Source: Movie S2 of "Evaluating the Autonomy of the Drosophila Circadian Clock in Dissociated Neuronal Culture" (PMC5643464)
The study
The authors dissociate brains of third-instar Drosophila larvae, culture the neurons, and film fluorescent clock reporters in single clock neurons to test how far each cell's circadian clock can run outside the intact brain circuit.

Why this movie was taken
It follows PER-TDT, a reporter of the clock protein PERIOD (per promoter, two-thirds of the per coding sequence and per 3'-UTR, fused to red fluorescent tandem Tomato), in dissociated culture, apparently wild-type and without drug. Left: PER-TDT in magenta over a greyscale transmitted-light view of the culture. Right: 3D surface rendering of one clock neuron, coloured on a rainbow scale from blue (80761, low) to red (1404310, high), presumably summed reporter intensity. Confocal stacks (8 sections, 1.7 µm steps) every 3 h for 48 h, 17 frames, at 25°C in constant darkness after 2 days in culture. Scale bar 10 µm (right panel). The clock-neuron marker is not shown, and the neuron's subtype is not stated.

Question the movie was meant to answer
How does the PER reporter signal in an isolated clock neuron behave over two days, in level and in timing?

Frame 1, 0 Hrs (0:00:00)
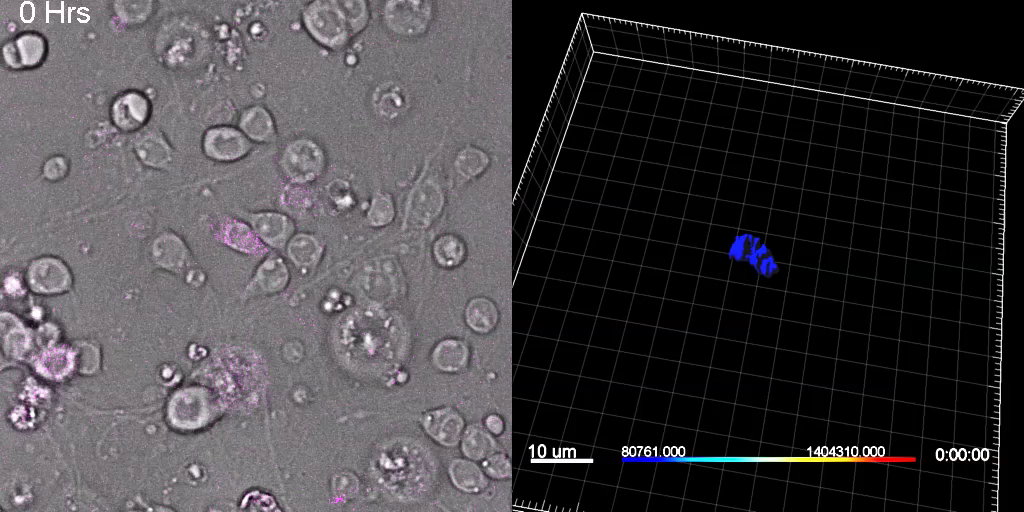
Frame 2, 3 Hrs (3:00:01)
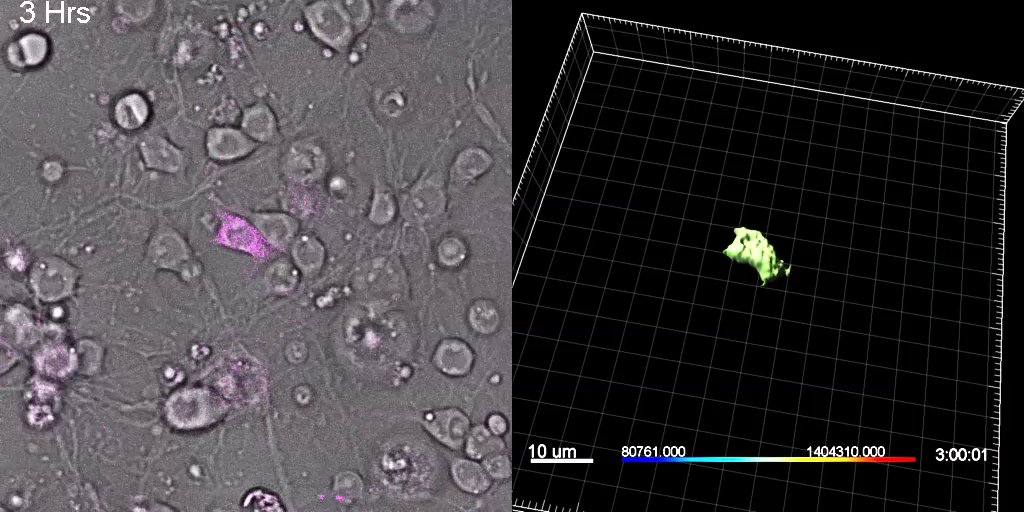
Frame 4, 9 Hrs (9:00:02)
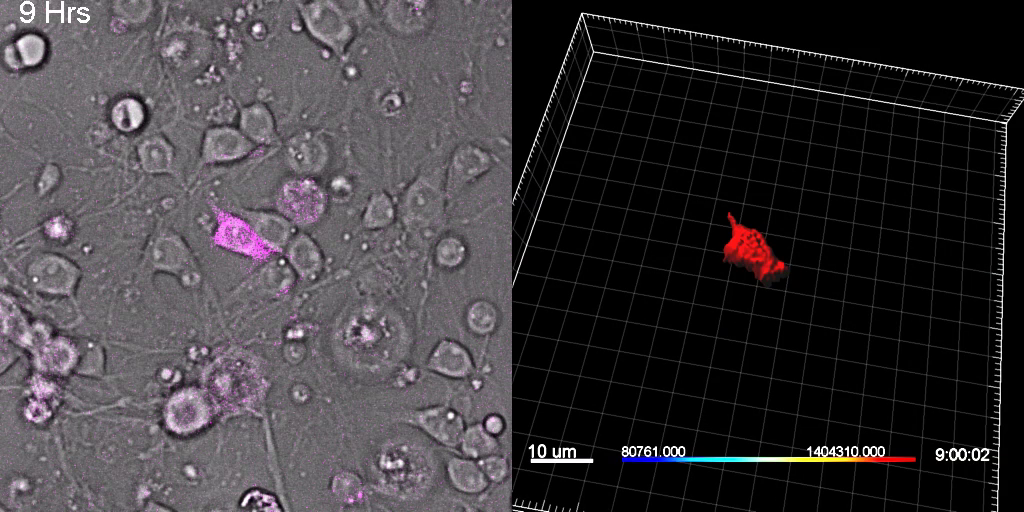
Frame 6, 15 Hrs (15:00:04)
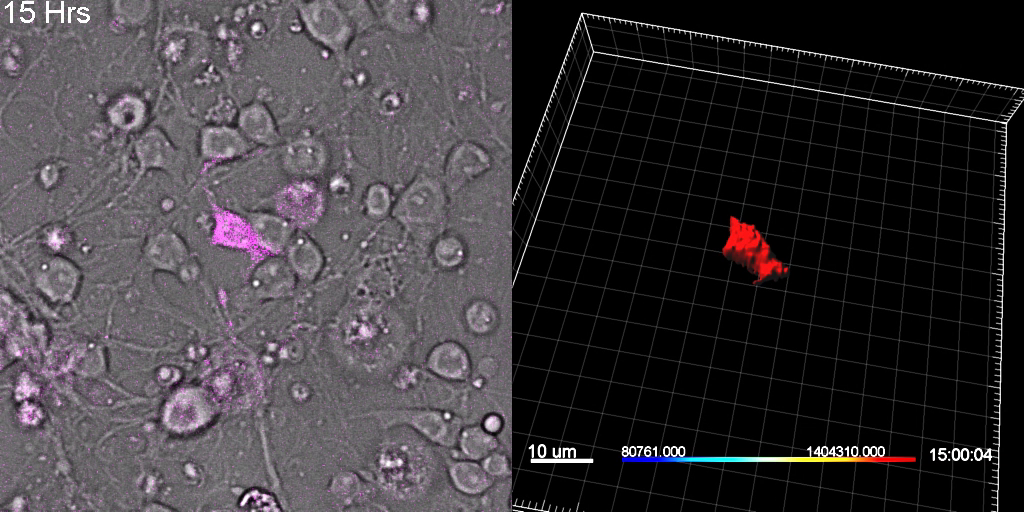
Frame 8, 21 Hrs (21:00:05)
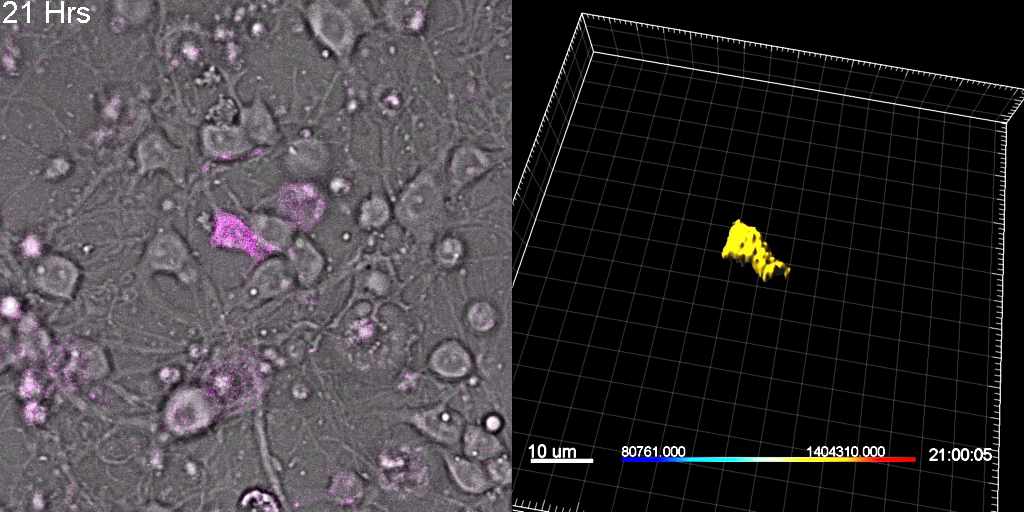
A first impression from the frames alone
One asymmetric PER-TDT pulse with a two-step loss instead of a repeating cycle. Seen: the neuron goes from patchy and bottom-of-scale at 0 h to the top of the scale at 9-18 h, falls to below mid-scale by 27 h, stays nearly level to 42 h, then drops again at 45-48 h. It is high at 15 h but low at 39 h. Known: a self-sustained loop should bring PER up again about one period later, and dissociated clock neurons were not rhythmic with a CLOCK/CYCLE transcription reporter. Inference: a pause between two loss phases is not simple single-exponential decay. Partial resynthesis may hold the plateau (a failed second cycle) before expression collapses, or a stable pool of reporter may remain after a labile pool is degraded. The 30 h and 42 h upturns could be abortive rises or focus noise.

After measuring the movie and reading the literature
One clock neuron's PERIOD signal rises, then fades
In the one cultured fly neuron filmed, the PERIOD reporter signal rises, halves, stays nearly level from 27 to 42 hours and slips again; part of the rise is shared by the whole field, and the rest fits irregular single-cell fluctuations the paper already plots.

A clock neuron taken out of the fly brain should, if its clock runs alone, make and clear PERIOD about once a day. One neuron was filmed, so everything here is n = 1 of 1, and no other movie shows this reporter.

The strongest caution concerns the rise. Raw signal climbs 5.4-fold by 12 h, but 5 of 5 other magenta objects brighten over the same hours. Divided by four of them, the neuron peaks at 6 h at 3.3-fold. Those objects may be debris gaining autofluorescence, so the true rise lies in between. The flat red top in the rendering is display clipping.

The fall is the cell's own: from 12 to 27 h it drops to 0.45 of peak while the 5 others stay at 0.96-1.12. It then stays near level to 42 h, varying by 4-7%. The last drop, to 0.79 of plateau at 48 h in the left panel and 0.61 in the rendering, is unlikely under 9% noise (P up to 0.007, left panel), but it rests on two points. It shrinks to 0.81 after normalising; one of 5 other objects also dips, and the soma shrinks and moves. The 30 h and 42 h upturns are not secure.

What the shape means is untested. In the left panel one decay to a floor is preferred over damped oscillation or two steps; in the rendering no model is favoured, so simple exponential decay is not ruled out. A labile-plus-stable pool does not predict a second loss about as fast as the first. A failed second cycle needs a synthesis measurement. The reporter lacks the CLK/CYC inhibition domain, so it reads the loop without closing it.

Simulated single pulses with a flat floor gave a second hump in a sixth-order polynomial in over 90% of runs, and circadian spectral peaks in 82-100%, though only 19-78% if the pulse decays to zero. A 48 h record therefore says little about pulse versus cycle. The authors also required manual inspection, so this does not overturn their 13%.

The paper covers this behaviour: it says PER-TDT fluctuates in varied patterns and cites this movie. Fig. 1C includes a pulse of similar height, and Fig. 4B a pulse, decline, bump and decline called rhythmic, in a pdfr mutant. Neither the two-step loss nor this cell is described. Mouse single-cell records met the same ambiguity.

Conclusion: an ordinary single-cell trace of a published kind. The fall and level stretch are seen; the rise is partly shared with the field; the mechanism is open.

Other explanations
1. Damped circadian oscillation, weak second peak near 40-42 h (about 25%, counted within the 75%). FOR: tail residual 3.5%, fitted period 28.8 h; the paper calls similar shapes rhythmic. AGAINST: the second rise is 22% or 5% depending on readout, at a blurred frame; AICc is worse than one decay to a floor. Not decidable in 48 h: a 6th-order polynomial gives a second peak in 91-99.98% of simulated single pulses with a flat floor, and MESA gives 18-36 h in 100% (order 4) or 82% (order 6) of those, but 78% or 19% for a pulse decaying to zero and 0% for a linear rise.

2. Labile plus stable reporter pool (about 8%). FOR: first decay (half-life 7-11 h) stops at a floor. AGAINST: the last loss has a similar half-life, 8-12 h, from three points. No turnover data.

3. Failed second cycle held by resynthesis (about 7%). FOR: a level stretch after fast loss needs continued synthesis if loss rate is unchanged (inference). AGAINST: no rise common to both readouts. The reporter lacks the CLK/CYC inhibition domain, so it reads the loop without closing it.

4. Largely optical or field-wide effect (about 10% for the whole course; likely contributes to the rise). FOR: 5 of 5 other objects brighten from 0 to 12 h, and normalising moves the peak to 6 h; shrinkage and movement of the soma may add to the last drop. AGAINST: the 12-27 h fall is not shared by any of the 5. Bleaching alone does not predict a rise or a 15 h plateau.

5. Failing health of this cell: soma still present at 48 h; endogenous PER unchanged after imaging in other cells. Not excluded for one cell, and could underlie the last drop.

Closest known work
Nearest, opened: PMC5643464 (source). Same reporter, culture and 48 h record, with varied single-cell pulses and damped two-bump traces. What is left as new is only the description of the 27-42 h level stretch and later slip in this one cell.
PMC5278502 (opened): PER-TDT rhythmic in 75% of LNvs in whole larval brain; reporter lacks the CLK/CYC inhibition domain; in the passages read, no PER-TDT time course in dissociated cells.
PMC2776301 (opened): mouse single-cell Per records could not separate damped from self-sustained clocks; same ambiguity, other species.
PMC2953532 (opened): dissociated Bmal1-null SCN neurons have non-rhythmic fluctuating PER2; mutant mouse.
PMC6892917 (opened): 70% of solitary SCN neurons rhythmic for PER2; a contrast.
PMC193604 (opened): fly clock neurons need intercellular communication (PDF) to sustain cycling; in vivo.
PMC3313962 (not opened, abstract only): model of damping in a clock-neuron network.

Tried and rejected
Flat red peak at 9-18 h as biology: rejected, colour-bar clipping. My first statement that neighbours do not follow the course: wrong for the rise (5 of 5 brighten) and for one late dip (1 of 5); it holds only for the 12-27 h fall. Duplicate frames: none. Period estimates: 26-33 h detrended, 31-47 h undetrended, depending on order; not used, since single pulses give circadian values too. Matching the cell to a Fig. 1C trace or raster row: suggestive only. Search for biphasic PER decay: nothing that tests this. Searches for insect single-cell clock cultures returned mainly the source paper.

